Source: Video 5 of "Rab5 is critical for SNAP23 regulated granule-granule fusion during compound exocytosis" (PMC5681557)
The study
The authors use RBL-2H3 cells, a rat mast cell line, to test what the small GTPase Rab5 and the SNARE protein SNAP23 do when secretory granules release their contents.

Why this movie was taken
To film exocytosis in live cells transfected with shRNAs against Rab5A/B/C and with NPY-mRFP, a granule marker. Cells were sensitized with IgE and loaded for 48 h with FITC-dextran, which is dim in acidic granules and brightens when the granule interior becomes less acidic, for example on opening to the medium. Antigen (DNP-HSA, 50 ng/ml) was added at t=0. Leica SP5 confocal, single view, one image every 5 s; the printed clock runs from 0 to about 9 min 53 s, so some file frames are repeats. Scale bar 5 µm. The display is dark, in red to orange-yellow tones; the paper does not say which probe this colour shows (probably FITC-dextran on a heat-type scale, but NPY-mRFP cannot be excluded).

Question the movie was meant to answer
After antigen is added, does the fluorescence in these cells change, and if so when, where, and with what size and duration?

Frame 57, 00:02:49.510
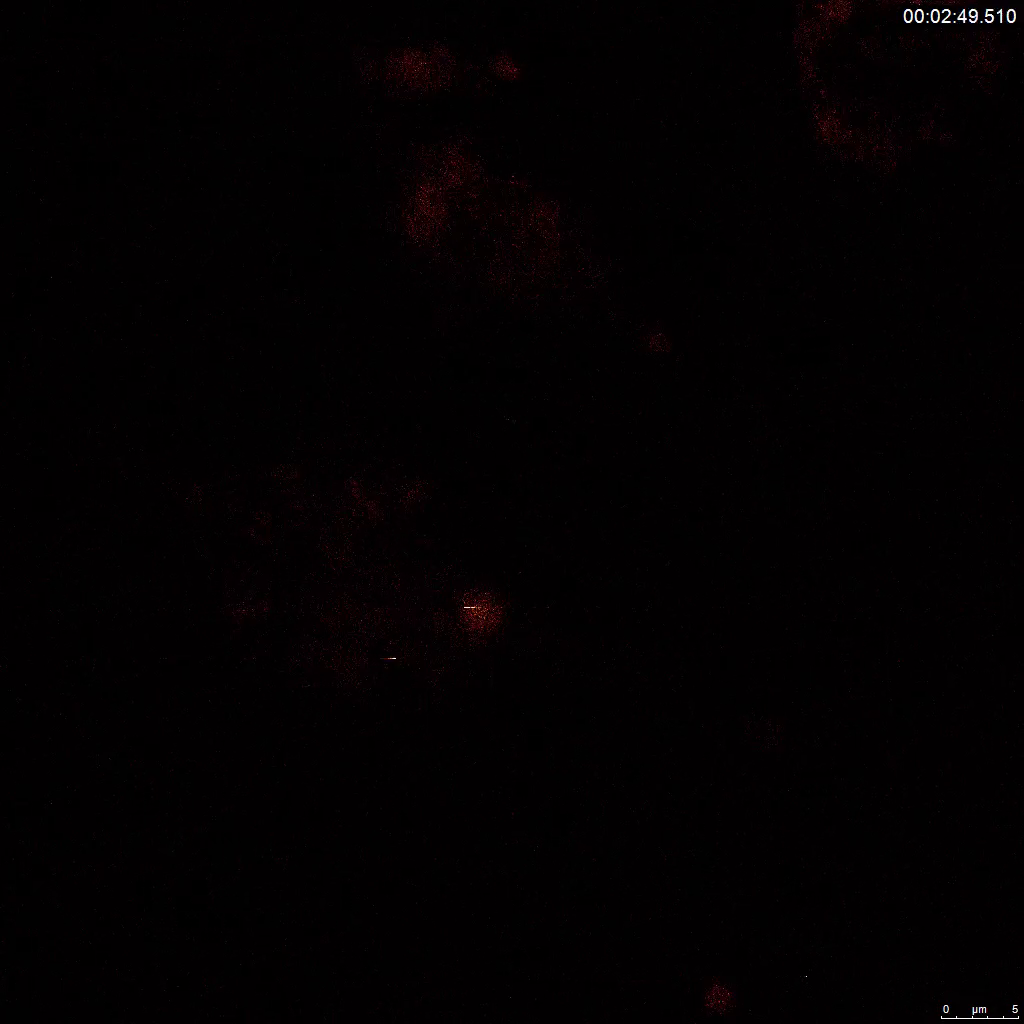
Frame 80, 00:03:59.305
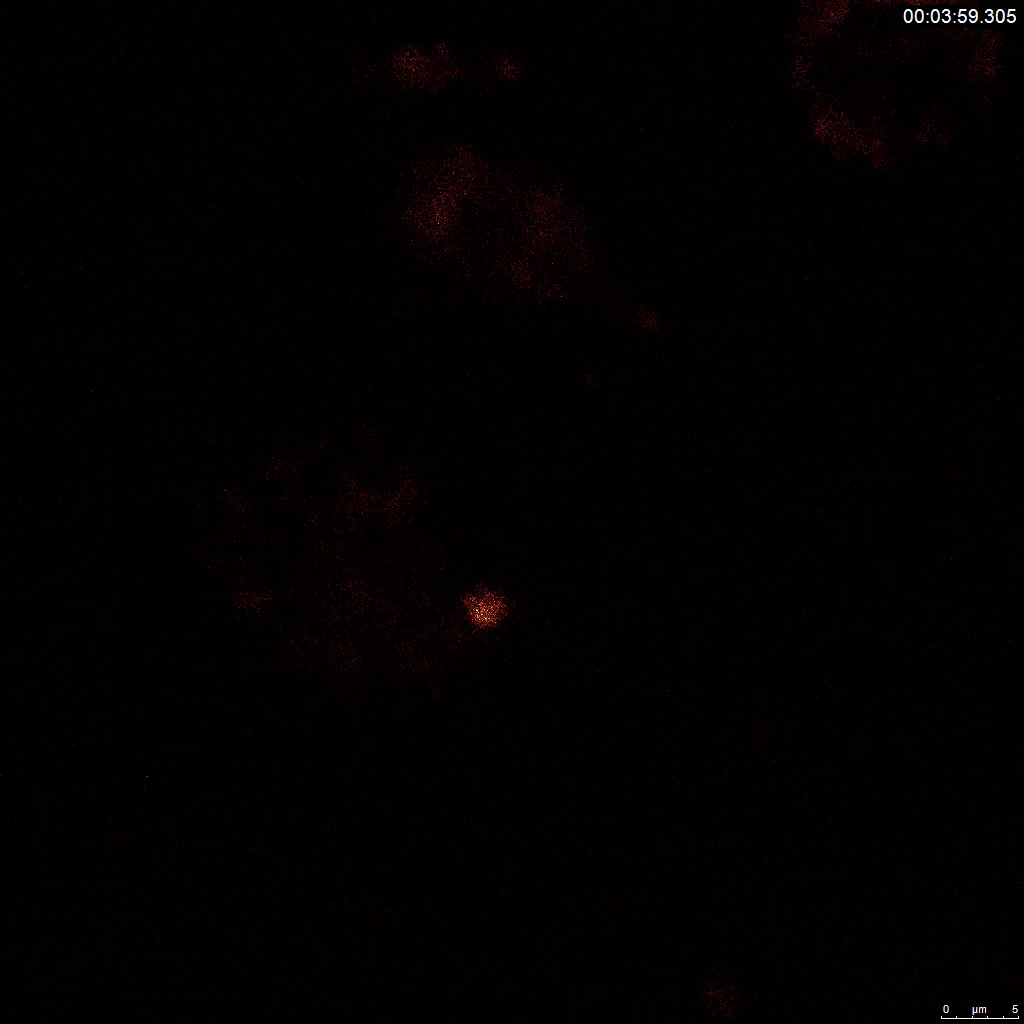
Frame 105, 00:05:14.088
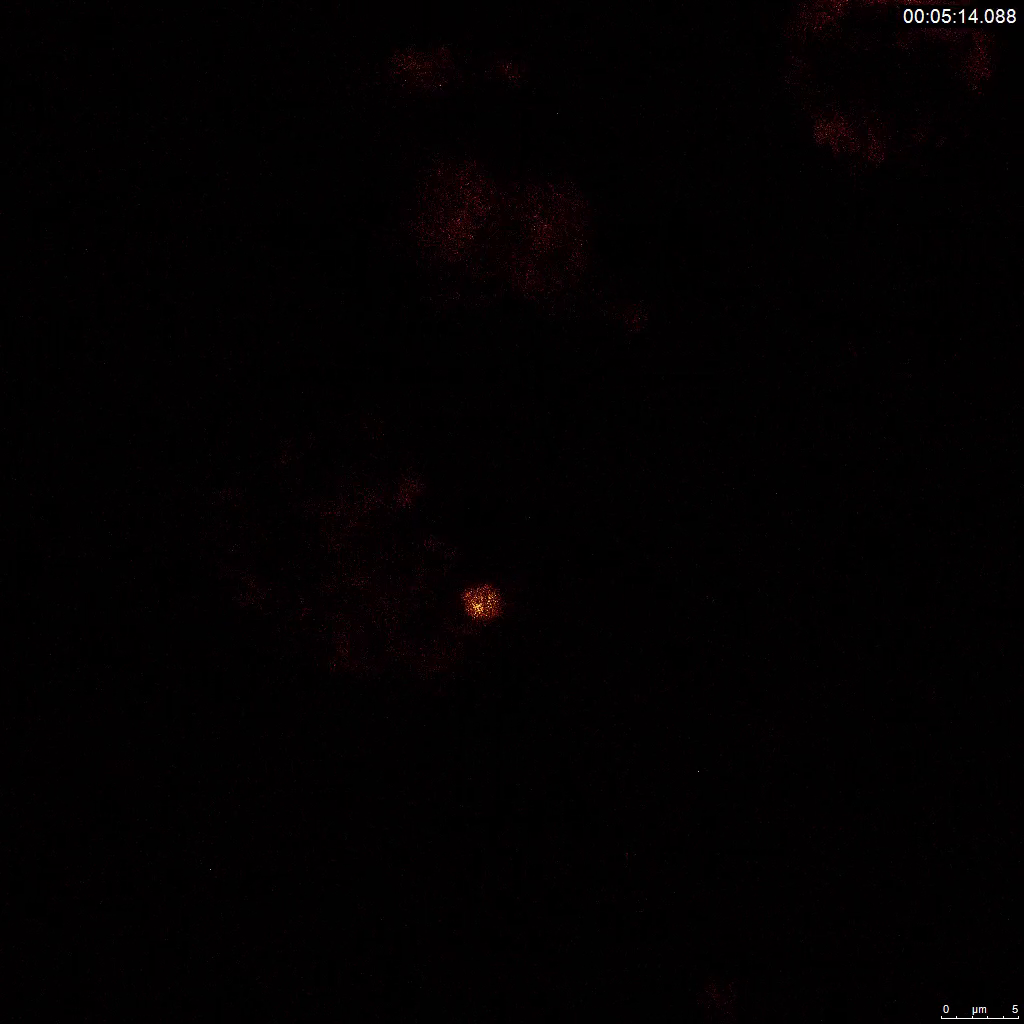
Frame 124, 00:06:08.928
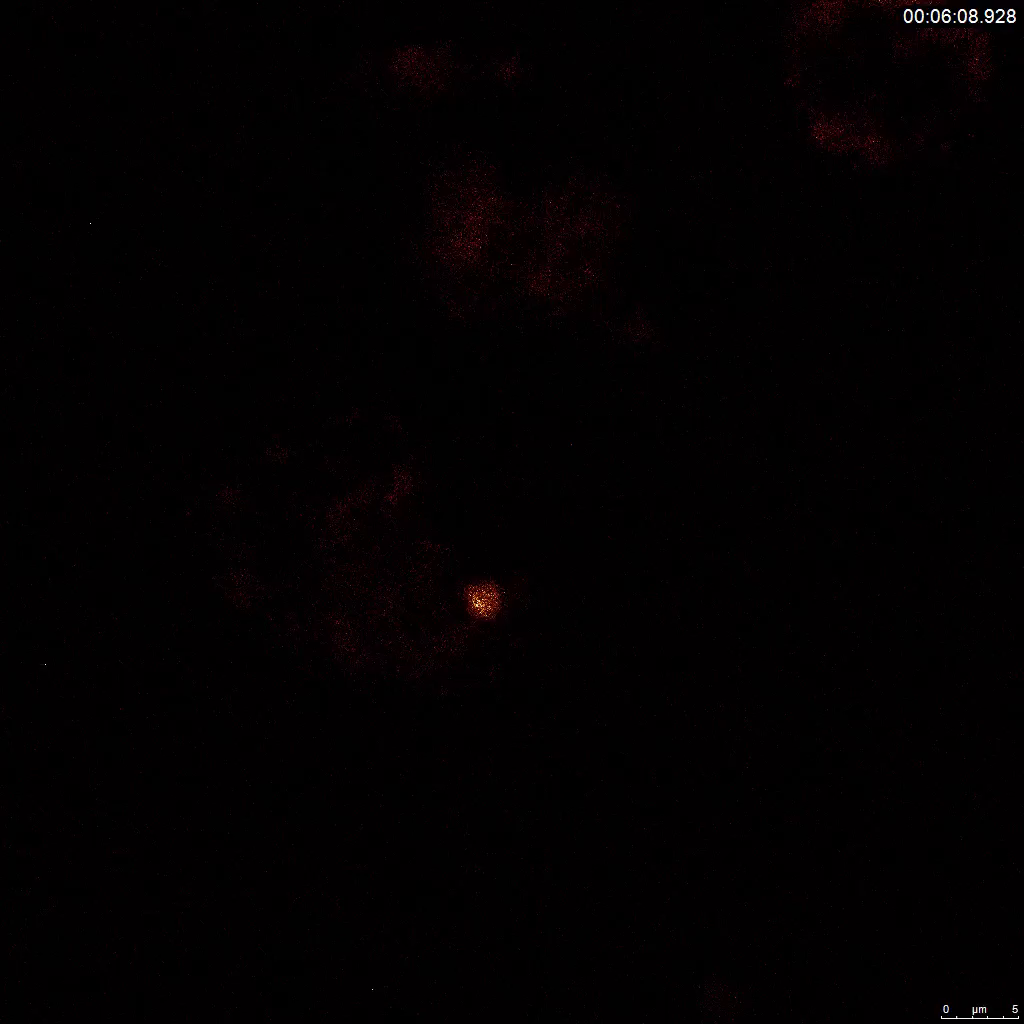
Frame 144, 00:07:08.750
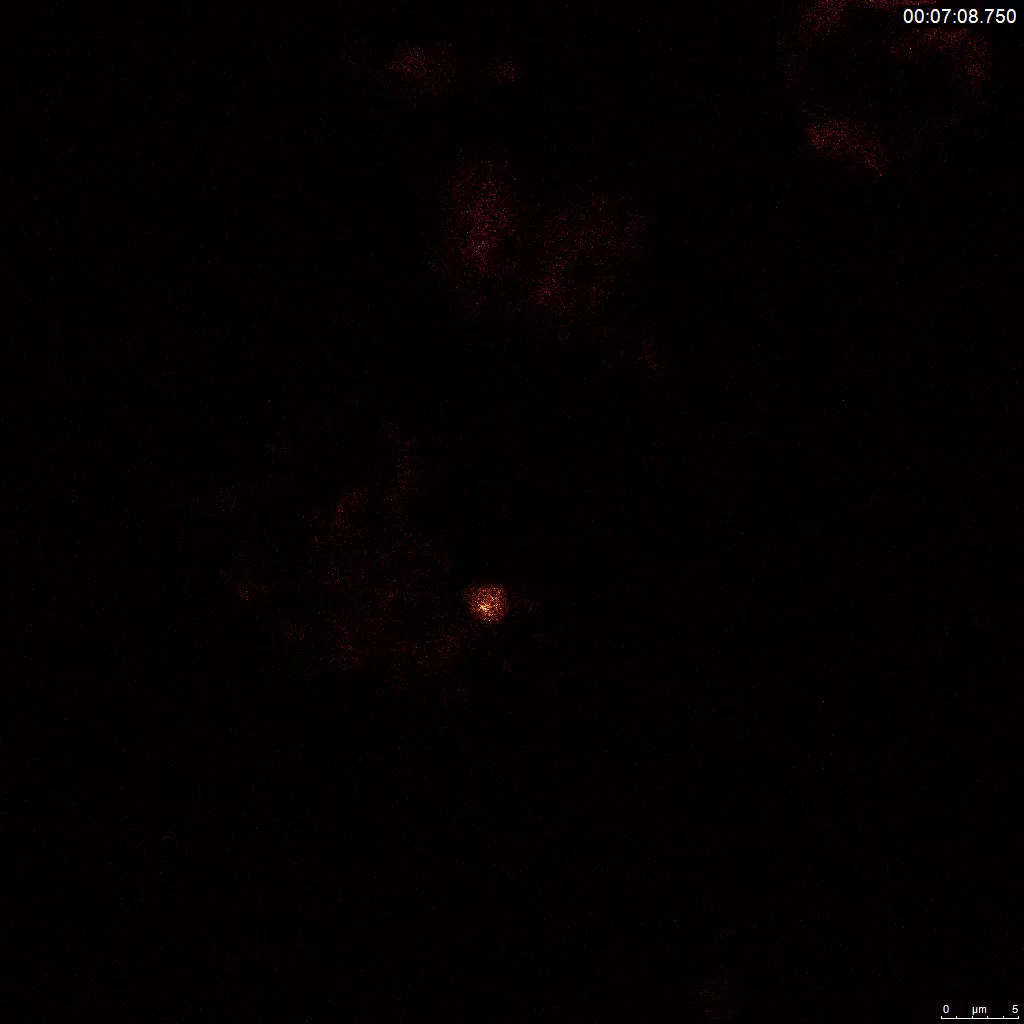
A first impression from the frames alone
A compartment of about 2.5 µm brightens over two minutes, holds, then slowly fades without a flash or cloud. Seen: after the focus reversal at about 2:40 the body rises steadily to about 5 min while tightening from about 3.3 to 2.5 µm, holds to about 6 min, then loses about 30% by 9:53. At about 3:40, when the isolated body near the lower edge was as blurred as at the start, this body was already about 1.6 times its starting signal, so focus may not explain the whole gain. Established: FITC is quenched by acid, and an open granule should brighten abruptly. Inference: slow loss of acidity (reduced proton pumping, a leak or a very narrow pore) or compaction of a granule cluster, followed by re-acidification, bleaching or slow dextran loss. Against a link to Rab5: the body exists at time zero, and a control-movie compartment also persists and fades late.

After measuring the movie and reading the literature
Large granule brightens, but focus drifts too
One large bright body in one mast cell roughly doubled in signal and later faded, but the microscope focus was moving during the whole rise, so a smaller real brightening is possible and its cause is untested.

The deciding tests (z-stack, separate channels, a pH pulse, no antigen) cannot be run on this movie, so the cause stays open. What follows concerns one body in one cell.

The body, about 2.5 µm across, sits at the base of the lower cell's process. It is present when antigen is added, nearly disappears by 2:20, returns at 2:40-2:55, reaches about twice its first-frame signal by 4-5 min, holds to about 7 min and loses about a third. Most of the rise is over by 4:04, its largest steps coincide with the focus reversal, and the fixed-threshold diameter does not shrink.

Focus was moving throughout the rise. A particle near the lower edge is sharpest exactly when the body is absent, then dims and blurs until about 5 min while the body gains. The two-minute time course therefore cannot be read as chemistry.

Focus alone is nevertheless not clearly enough. When early and late frames are matched by the particle's brightness, the body is 1.42 or 1.51 times its early value, while six other structures in two cells are at 0.62-1.03. With a second gauge it is 2.04, against 0.75-1.13 for the six. Matching by the body's own blur gives 1.3-2.5. These results went against my first conclusion, which I withdraw. They do not settle the matter. The body is far more focus-sensitive than the comparison structures, the matched sets are only 3, 5 and 11 early frames, matching the first frame by neighbouring-cell images gives 0.90-0.93, and a control spot in Video 1 also gives 1.2-2.3 by own blur although it does not double overall.

A body-specific gain beyond global focus is thus about 55% likely. It may be vertical movement of the body in a cell changing shape, or a real dequenching; loss of acidity is only inference. Against the latter, average FITC in other Rab5-knockdown cells does not rise before ammonium chloride (Fig. S3). In favour, two large compartments in Video 4 brighten slowly, though over a longer span, in other constructs and without focus control.

The paper shows this body at four times in Fig. 6b and reads an arrowed spot in it as tiny structures, likely single granules being released. A large, persistent body already present at the start does not favour that. The dash in the 2.50 panel is a scan streak. Vesicles over 2.5 µm in stimulated RBL cells are already known. New here is only this body's time course, with its focus caveat.

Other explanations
(a) Focus travel plus matching error, no change in the body: ~45%. For and against as above. 
(b) Body moved vertically relative to glass and neighbours: ~25%. For: the upper cell changes shape, the body's centre drifts ~7 px, RBL cells spread on antigen (PMC9954420, opened). Against: own-blur matches remain above 1, weakly. 
(c) Slow loss of acidity in a closed compartment or a narrow pore, later reversed: ~20%. For: body-specific excess, no flash or cloud. Against: one body; probe shown not stated; average FITC in the Rab5-knockdown cells of Fig. S3 does not rise until NH4Cl. 
(d) Compaction or granule fusion into the body: ~7%. Against compaction: constant fixed-threshold diameter; summed signal should not rise. 
(e) Authors' reading, single tiny granules being exteriorized here: ~3%. Against: present at t=0, ~2.5 µm across, persists; its inner bright patch persists (texture correlation 0.5-0.7 to ~50 s). 
The late fade (x0.66-0.75 vs cytoplasm 0.83, upper cell 0.90, upper-right 1.04, top-left 0.92, bead 0.76) could be focus, bleaching, re-acidification or loss.

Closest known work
PMC5681557 (source, opened) is nearest: same body in Fig. 6b, and gradual dequenching of a granule joined to an open one (Fig. 6e-f, other cells). Left as new: only the body's time course, its presence at t=0, and the possible 1.4-1.5x excess. 
PMC4214793 (opened): CD63-positive vesicles >2.5 µm in more than half of stimulated RBL-2H3 cells; same size and stimulus, but fixed cells and no pH readout. 
PMC5584528 (opened): bafilomycin raises mast cell granule pH and swells granules; drug-induced, over hours. 
PMC9954420 (opened): RBL spreading on antigen; supports movement. 
PMC4133723, PMC11599123 (opened for dextran): no match.

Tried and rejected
My first draft called the rise an artefact at 75%; the placebo test went against that and it is withdrawn. The draft also listed only t=0 image matches (0.94, 0.94, 1.00); matches from 10 and 20 s were 1.13-1.43, and with single frames the bead image gives 1.34-2.57 with wide ambiguity. Bead width in a check was mis-indexed ('beadS' plots invalid); redone in a check. Top-left image correlation is flat in time and unusable as a clock. Shrinkage rejected by fixed-threshold diameter; noise by texture persistence; clipping and repeated frames excluded. Positive check: the same kind of measurement finds a local jump to 1.5-1.65x near 200 s at the control margin in Video 1, with new lobes visible.

